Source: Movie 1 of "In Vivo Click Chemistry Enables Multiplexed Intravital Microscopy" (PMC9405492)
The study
The authors image cells in living, anaesthetised mice through implanted window chambers. They test a chemical method in which antibodies carry a fluorophore on a cleavable linker, and a small tetrazine reagent (HK-Tz, the "scissors") is applied to the tissue to cut the fluorophore off, so that the tissue can be stained again in repeated cycles.

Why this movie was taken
It is a check on the condition of the tissue after repeated exposure to the reagent. It shows a live MerTK-GFP mouse, in which macrophages are described as containing GFP (green, the only colour in the frames), after three cycles of HK-Tz treatment. Single panel, 512 by 512 pixels, 35 frames. The text describes a time lapse of about 1 h; the frame interval is not stated, and no clock or scale bar is visible in the first and last frames. The movie's legend does not say whether the window is dorsal or cranial, or whether tumour cells are present.

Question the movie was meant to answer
What is the state and behaviour of the GFP-labelled cells in the living tissue after repeated HK-Tz treatment?

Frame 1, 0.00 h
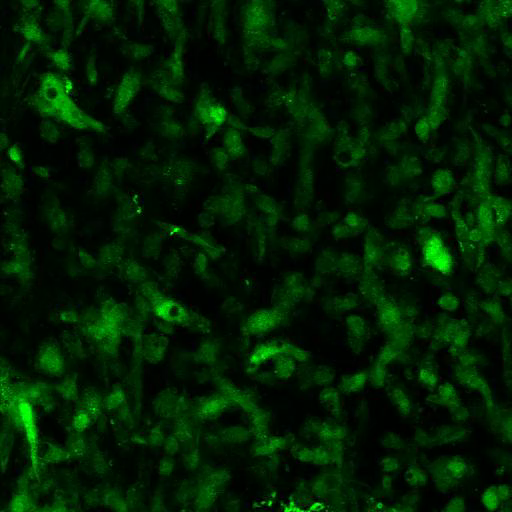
The tissue is a dense community of macrophages in a living mouse, reported by GFP under MerTK expression. MerTK is a receptor that, in other work, lets macrophages recognise phosphatidylserine on dying cells through bridging proteins such as Gas6 and engulf them. Healthy tissue macrophages extend and retract processes, sample their surroundings and take up material, and some crawl; all of this needs ATP, a working cytoskeleton and blood supply. The experiment asks whether these activities survive three rounds of HK-Tz. The reagent is designed to cut the antibody linker, not GFP, so retained GFP reports intact cytoplasm.

At the outset, many cells hold GFP within clear outlines, which argues against widespread membrane rupture. Their forms are mixed: rounded bodies, spindles, and a few large, tapered cells that look polarised, as migrating or matrix-aligned cells often do. Brightness also varies, through reporter level or depth in the optical section. Two large cells each exclude GFP from a sharp round compartment, probably a phagosome or vacuole, though a nucleus cannot be ruled out. The brightest puncta and the ragged patch at one edge may be autofluorescent lysosomal material or debris. Shape alone cannot establish viability; movement over the coming frames will test it.

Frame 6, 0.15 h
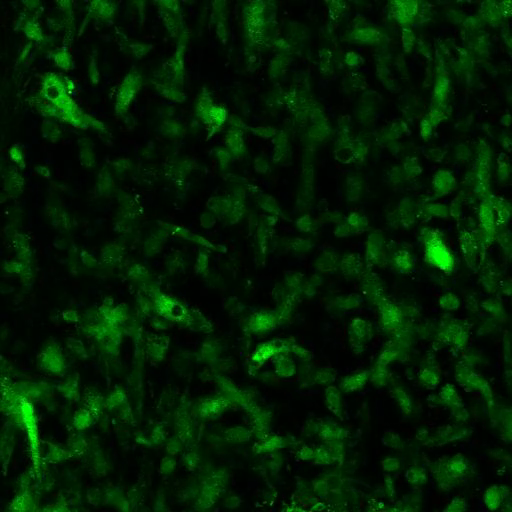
Most of the macrophages keep their places and hold their GFP over these nine minutes or so, behaving like a settled population more than a migrating one. The large tapered cells keep their polarity without advancing relative to their neighbours, so their shape probably reflects anchorage along matrix or vessels, at least for now. No cell visibly bursts, blebs or abruptly loses its GFP, which argues against rapid membrane failure, though slower injury remains possible.

The round GFP-free compartments in the two large cells stay sharp and travel with their cells. That fits a stable vacuole or a phagosome still digesting its contents, since breakdown often takes tens of minutes or longer; freely diffusing GFP would normally enter a nucleus.

Two smaller cells hint at activity. A two-armed cell built around a large vacuole shortens and thickens one arm, and the round cell in the hollow of the crescent-shaped macrophage begins to lose GFP from its centre while its rim stays bright, as if a cavity were opening. The whole tissue drifts together, and fading puncta and edge patch show a slight change in depth, so these changes are probably, not certainly, active.

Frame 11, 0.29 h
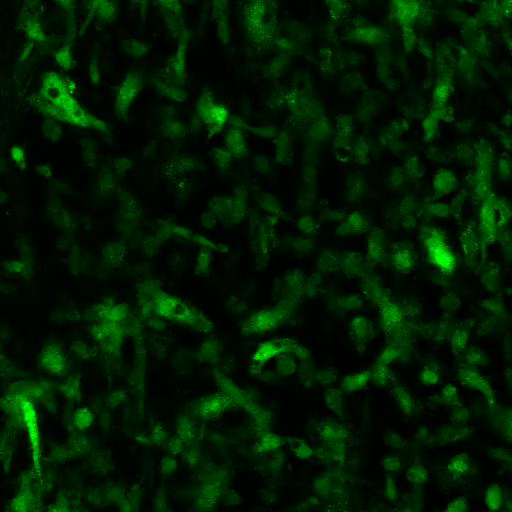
A round macrophage nested in the hollow of the crescent cell opens and closes a cavity, the clearest active behaviour so far. Its centre loses over a third of its GFP signal by about 0.18 h, leaving a bright ring with a gap; two minutes later the ring is a notched C, and by 0.24 h the cell is filled again. Neighbouring cells change little over the same few minutes, so refocusing is unlikely. The form fits a circular ruffle or macropinocytic cup, which actin builds from membrane ruffles (PMC4179697), or a short-lived vacuole; no uptake is seen directly. The nearby two-armed cell also reshapes around its large vacuole, drawing the arms into two upright lobes.

The other macrophages stay anchored, and none crawls far, blebs or bursts. The tapered cell now shows a second, smaller GFP-poor spot in its narrow end. A faint trace was there at the outset, so an existing vacuole coming into the section is likelier than a new one. Several small cells and the edge patch fade step by step, which also points to a slow depth change; bleaching alone would dim all cells more evenly.

The compartment in the other large cell survives with less contrast, probably through the same refocusing.

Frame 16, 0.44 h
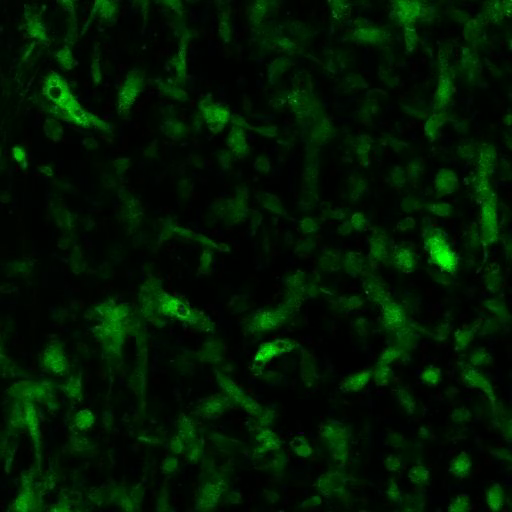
Most of the macrophages remain anchored, and the section through them keeps changing. The bright spike-shaped cell dims steadily over about nine minutes while the broad cell beside it stays visible, and the small round cell in the hollow of the crescent-shaped macrophage fades. No burst or blebbing accompanies these losses, so cells leaving the focal plane is the likeliest cause, although slow GFP leakage from individual cells cannot be excluded. One exception to the stillness is a small round cell in a cluster, which shifts by about a third of its length past neighbours that stay put, perhaps slow crawling.

The vacuole in the second large cell is sharp again, so its earlier loss of contrast does not support digestion or shrinkage. In both large cells the compartment now looks like a dark rim around a faintly brighter centre. This would fit a phagosome holding a particle, perhaps autofluorescent or GFP-bearing debris from an engulfed neighbour, but light from cytoplasm above or below could also produce it. The crescent cell keeps small GFP-poor spots at its ends, in the places where they could be seen earlier, probably lasting vesicles. Such compartments show uptake at some point; no engulfment is seen here.

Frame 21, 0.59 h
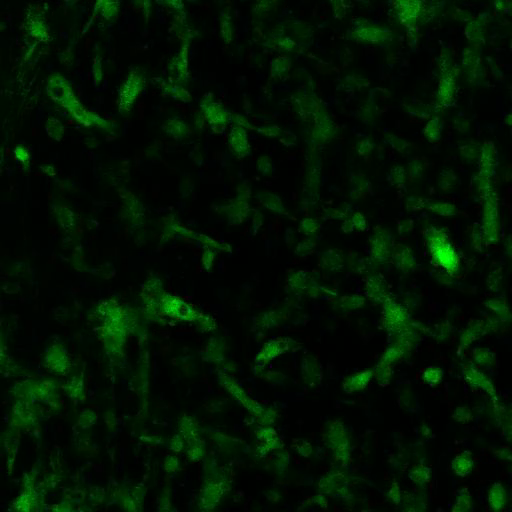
A macrophage near the edge changes shape: its compact, rounded body draws out into a curved spindle about 60% longer and a quarter narrower, most of it within some five minutes. The surrounding cells change little in that time, so active elongation, probably driven by its actin cytoskeleton, is likelier than refocusing, though an arm coming into the section could contribute. Its centre moves little, so this is reshaping more than travel.

The other macrophages stay anchored through these nine minutes, and the exchange of cells in the section runs both ways. The vacuolated tapered cell and the crescent cell dim steadily, and the tapered cell's pale flank drops out of view, while a fine fibre-like process becomes clearer. The brightest broad cell keeps its GFP. Gradual loss in some cells beside gain in others fits tissue moving slowly through the focal plane; widespread leakage or bleaching would not brighten neighbours. Selective leakage from a few cells remains possible, but none blebs or breaks up.

The tapered cell's compartment stays about the same size as the cell dims, so this is not evidence of digestion. The second large cell's compartment still has its dark rim and paler centre, suggesting a long-lived vacuole or slowly processed cargo.

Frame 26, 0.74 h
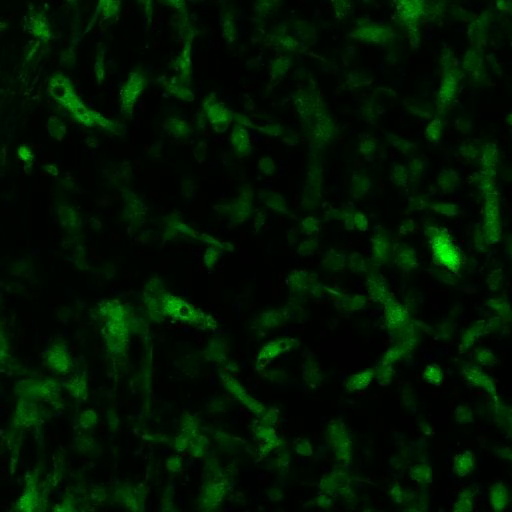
The macrophages mostly hold their positions and GFP, and several that had dimmed reach their faintest around 0.65 h and then begin to recover. The tapered cell brightens again with its large compartment sharply outlined, and the crescent cell regains contrast. GFP lost through a ruptured membrane would not return within minutes, so this reversal weakens the leakage explanation for these cells and favours a focal plane moving back the way it came.

The tapered cell's smaller GFP-poor spot is also clear again in its narrower part, probably the same vacuole seen earlier and so lasting tens of minutes. In the crescent cell, the round GFP-poor compartments at the ends sharpen in the places where they were seen earlier, so long-lived vesicles returning to focus are likelier than swelling new macropinosomes. The second large cell's compartment keeps its size and paler centre, without visible evidence of digestion.

The curved cell near the edge extends no further but keeps its long, narrow form even as the section begins to move back, which supports its earlier elongation as a lasting change of shape. The cells look structurally preserved, and at least this one could still remodel itself.

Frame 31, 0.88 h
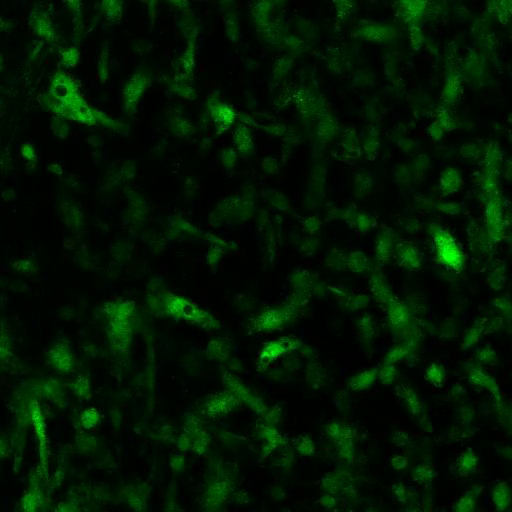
The macrophages come back into view as the section returns toward an earlier depth, which allows real shape changes to be separated from refocusing. The tapered cell's flank widens from a narrow band into a broad wedge over about seven minutes, but it had the same broad flank before it dimmed, so this is probably the old form returning and not a new lamellar protrusion. The spike-shaped cell near the edge brightens again in its old place, so its earlier fading was focus loss, not death. A round cell above the tapered cell and the broad cell next to the crescent cell likewise regain signal without travelling in.

Compared with the last pass through this depth, about half an hour ago, some cells do differ. The tapered cell's thin tail reaches further, by roughly the width of its large vacuole; the curved cell near the edge is still longer and narrower; and a small round cell in a cluster lies about half its own length further on while its neighbours have stayed put. These fit slow process extension and crawling, though an uneven return of the section could exaggerate them.

Both GFP-poor compartments in the tapered cell and those in the crescent cell persist. No cell visibly ruptures or blebs.

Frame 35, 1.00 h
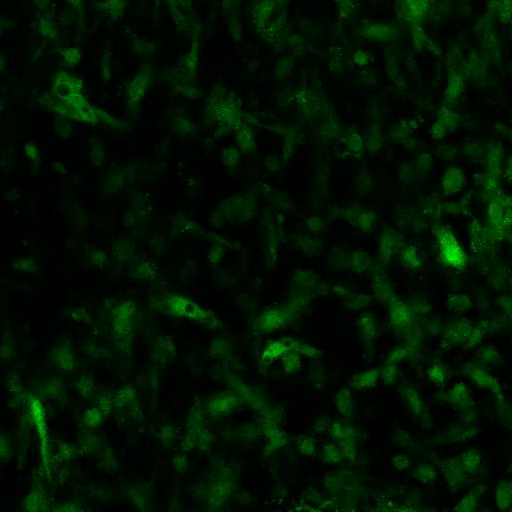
A broad macrophage beside the tapered cell changes form within a few minutes: its bright compact core gives way to a wider, ragged outline with short projections. At first its total GFP is almost unchanged while its area grows by about 15%, so the cytoplasm is probably spreading into ruffles or branches; rupture would have cost it GFP. A shift of the section is a weaker explanation, because the cells around it have returned to forms they showed earlier, and at those depths this cell had a smooth, bright core. An uneven tilt of the tissue cannot be excluded.

The other macrophages end the hour mostly anchored and well outlined. The spike-shaped cell sharpens further, a branched cell emerges beside the brightest broad cell, and a round cell reappears in the crescent cell's hollow, supporting focus loss over death for the one that faded there.

The tapered cell's flank widens no further. Its compartments and the second large cell's vacuole persist without clear shrinkage. The final dimming affects cells across the field, so it is not cell-specific leakage, though the ragged cell dims most.

These macrophages show preserved structure and some active reshaping; engulfment and digestion remain undemonstrated, and slower or sublethal injury is not excluded.

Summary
MerTK-GFP reports macrophages, which in other work use MerTK to recognise and engulf dying cells (PMC6515593). Here most behaved as a settled, mixed-shape population: over about 1 h they kept their relative places while the whole tissue drifted together. The optical section moved away from its starting depth until about 0.65 h, then came back, unevenly, to roughly its level at 0.2–0.3 h. The spike-shaped cell and the round cell in the crescent cell's hollow were lost by 0.59 h and returned by 0.94 h, so their fading was focus loss and not death. The tapered macrophage's broad flank vanished and returned with depth, so its widening around 0.88 h was not a protrusion. Other changes do not follow depth. The round cell opened and refilled a central cavity between 0.12 and 0.24 h; a cell near the edge elongated around 0.5–0.6 h and stayed long; a small cell crept about one cell length past still neighbours in 40 minutes; and a broad cell spread into a ragged outline after 0.91 h. Round GFP-poor compartments persisted in two large cells. No cell was seen to burst or bleb, and no engulfment was seen.

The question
The movie answers partly. After three HK-Tz cycles, macrophages keep GFP, outlines, processes and internal compartments for about an hour; losses around 0.65 h followed by recovery argue against mass lysis. Comparing moments at similar depth shows mostly the same cells beside the same neighbours, with a few that had reshaped or shifted. This supports structural preservation and suggests working cytoskeletons in at least some cells. It does not demonstrate uptake or digestion, and blood flow is not visible. Most cells are dimmer near the end than at similar depth earlier, through imperfect refocusing, bleaching or slow GFP loss. With no untreated comparison, viability marker or later time, sublethal or delayed injury remains possible.

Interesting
1. Long-lived round compartments. Two large macrophages keep a GFP-poor compartment, often with a paler centre, at about constant size. The tapered cell's second spot is faint at the start and clear by 0.29 h, and the crescent cell's end spots are visible early, so none is clearly new. They could be phagosomes with slowly digested cargo; a GFP-poor nucleus is possible for the large ones. Moderately confident that they are real structures, unsure of their identity. Test with a nuclear dye, a lysosomal or pH probe, and z-stacks.

2. A cavity that opens and closes. The round cell beside the crescent cell becomes a ring, then a notched C, then fills again within about seven minutes, while its surroundings barely change. A circular ruffle or macropinocytic cup would fit, as would a transient vacuole. Confident in the event, unsure of the mechanism. Test with fluorescent dextran, an actin reporter and fast z-stacks, with and without HK-Tz.

3. Few movers among many still cells. Most spindle and tapered macrophages hold their place, perhaps anchored along matrix or vessels, or perhaps slowed by treatment, while a few cells elongate, spread or creep. Confident in the general immobility; moderately confident in the exceptions, since depth also changed. Test with collagen second-harmonic imaging, a vessel dye, an untreated control and a local laser injury.

